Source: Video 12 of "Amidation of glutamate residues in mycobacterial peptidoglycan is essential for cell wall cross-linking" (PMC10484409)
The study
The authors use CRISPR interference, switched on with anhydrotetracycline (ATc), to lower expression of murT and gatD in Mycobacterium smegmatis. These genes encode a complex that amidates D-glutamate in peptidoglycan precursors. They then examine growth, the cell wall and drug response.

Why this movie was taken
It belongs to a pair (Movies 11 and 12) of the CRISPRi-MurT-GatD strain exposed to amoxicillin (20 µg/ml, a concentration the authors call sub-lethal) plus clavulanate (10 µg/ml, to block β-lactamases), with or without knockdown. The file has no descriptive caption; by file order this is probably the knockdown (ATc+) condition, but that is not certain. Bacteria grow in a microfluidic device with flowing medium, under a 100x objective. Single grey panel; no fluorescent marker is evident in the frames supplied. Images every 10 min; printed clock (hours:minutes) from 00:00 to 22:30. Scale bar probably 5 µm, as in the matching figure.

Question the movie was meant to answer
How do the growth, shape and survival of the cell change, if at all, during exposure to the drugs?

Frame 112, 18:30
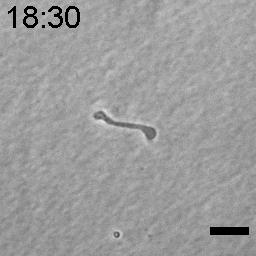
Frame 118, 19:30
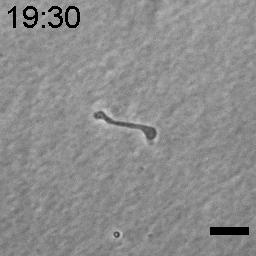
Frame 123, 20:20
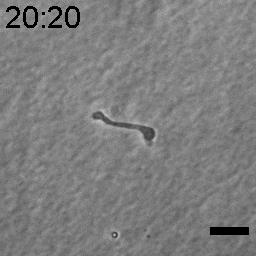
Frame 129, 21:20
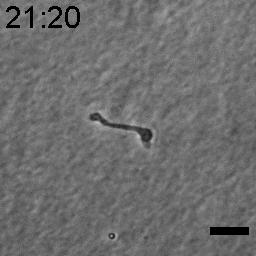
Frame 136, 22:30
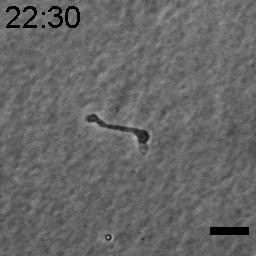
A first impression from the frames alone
A pale, rimmed sac appears in one step while the cell body stays dense. Frames and notes: the small nub barely changes from about 19:30 to 22:00. By 22:10 it is a pale sac with a thin rim, its tip about 0.6 µm farther out, and it then hardly changes to 22:30. The body and slim middle stay dense. Inference: a local break in weakly crosslinked wall let envelope bulge out, and something then stopped it, such as the outer mycomembrane layer, resealing, or loss of driving pressure. Retaining cytoplasm for at least 20 minutes beside an open-looking sac is not ordinary explosive beta-lactam lysis. The sac could instead be an emptied envelope pocket or trapped leaked material.

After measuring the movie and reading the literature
One bacterium's polar nub becomes a pale sac
In the one cell filmed, after about 22 hours of drug treatment with a cell-wall gene pair switched down, a small bump at one end lengthened by about half a micrometre within one 10-minute interval into a pale rimmed sac, while the rest of the cell stayed dense for the 20 minutes left in the movie.

The cause of this event cannot be tested in the file: there is one cell, one event, ten-minute sampling, no dye and no frame after 22:30. What can be tested is whether the event is real, and it is.

A mycobacterium depleted of MurT-GatD and exposed to amoxicillin-clavulanate swells at both poles over a day; Supplementary Figure S6B confirms this condition. After alignment on the body, a zone just beyond a nub on the second pole darkens by 15.5 grey levels between 22:00 and 22:10. Background steps have an SD of 1.3 but reach 12.7, so it matters that this one stays in place for all three remaining frames. The bright fringe beyond the tip moves out by about 0.5 µm, and the structure has a dark tip and a paler inside. Bead contrast and brightness are steady.

The first description needs two corrections. The nub is not inert: it becomes measurable at 18:40, darkens, and creeps outwards slightly before the step. And 'the body is unchanged' holds only to a few per cent. Club density and integrated darkness stay within scatter, but the finer club area falls by about 2% and two cruder counts fall further, so a small leak is possible.

The most likely reading is herniation of a weakened pole under internal pressure. That is inferred from other work: E. coli bulges that appear in seconds under cephalexin, and blebs prevented by high osmolarity in M. smegmatis lacking L,D-crosslinks. A leaked pocket or a sac tilting into view remain live rivals. Arrest of the break by the mycomembrane or by resealing is untested. Keeping a dense body beside a bulge is not exceptional either, since E. coli bulges persist for tens of minutes under hyperosmotic shock.

The source paper already prints the sac. Figure 5I appears to show this cell, flipped, with an arrow on the sac labelled polar bulging (by eye), and the text says such cells 'ultimately lysed'. The timing, the earlier nub and the still-dense body were not found in the passages, figure panels or supplement read.

Repetition is not testable. Five other movies show no sac, but none combines knockdown with drug, and the drug-only movie stops at 13:40. What is left as new is a two-step time course in 1 of 1 cell: a real detail of a known kind of event, of modest interest.

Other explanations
1) Leaked or emptied pocket from a dying or dead cell: about 23%. For: pale interior; base of nub becomes paler at the step; coarse area counts fall slightly; length had plateaued near 8 µm since about 15:00. Against: club density and integrated darkness do not change beyond scatter.
2) A pre-existing sac tilting into focus or into the image plane: about 12%. For: nub flattened and tilted in frame 133; no focal series. Against: bead contrast and body alignment steady.
3) Debris caught at the nub: about 3%. For: background boxes show passing steps up to 12.7 levels. Against: continuous with the nub and stays for three frames under flow.
4) Polar growth or branching: about 2%. Against: pale, and a single step.
5) Focus, brightness or compression artefact: under 1%.

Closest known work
PMC10484409 (opened; source, nearest): same cell and sac printed as polar bulging. Left as new: only the timing and the still-dense body, in 1 cell.
PMC8372035 (opened, passages): E. coli under cephalexin; bulge in seconds, swelling for minutes, then lysis; bulge lifetime about 3 min, tens of minutes under hyperosmotic shock; detached bulges can stay stable. Same: fast protrusion from a dense cell, persistent bulges. Differs: organism, no nub lasting hours.
PMC6231781 (opened, passages): M. smegmatis without L,D-transpeptidases; local blebs prevented by high osmolarity, lower local stiffness. Same organism and crosslink logic. Differs: gradual swellings in ageing wall.
PMC4483258 (opened, passages): PonA1 overproduction gives bulging and ectopic poles; no pale sac in passages read.
PMC10050696 (opened, passages): murT/gatD knockdown with beta-lactams; no single-cell sac in passages read.
PMC6737244 (abstract only): peptide-treated bacteria, peptidoglycan failure, leakage and membrane-bound blebs.
PMC9113562 (abstract only): membrane blebbing in phage-infected M. smegmatis.

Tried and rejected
Rejected as causes: focus change (bead), lamp/display drift, repeated frames, stage drift (body alignment), passing debris (persists in place). Measures not relied on: a check body segmentation (splits at the thin waist), a check area (includes nub), summed sac darkness in a check (halo contaminated). They are reported because a check and the coarse count in a check lean towards a small body loss. Looked for sacs in five other movies: none, but none has knockdown plus drug. Could not be run: sub-minute sampling, dyes, osmotic support, focal series, later frames, more cells. Only openly licensed papers and keyword passages were read; the faropenem cytolysis paper was not retrieved.

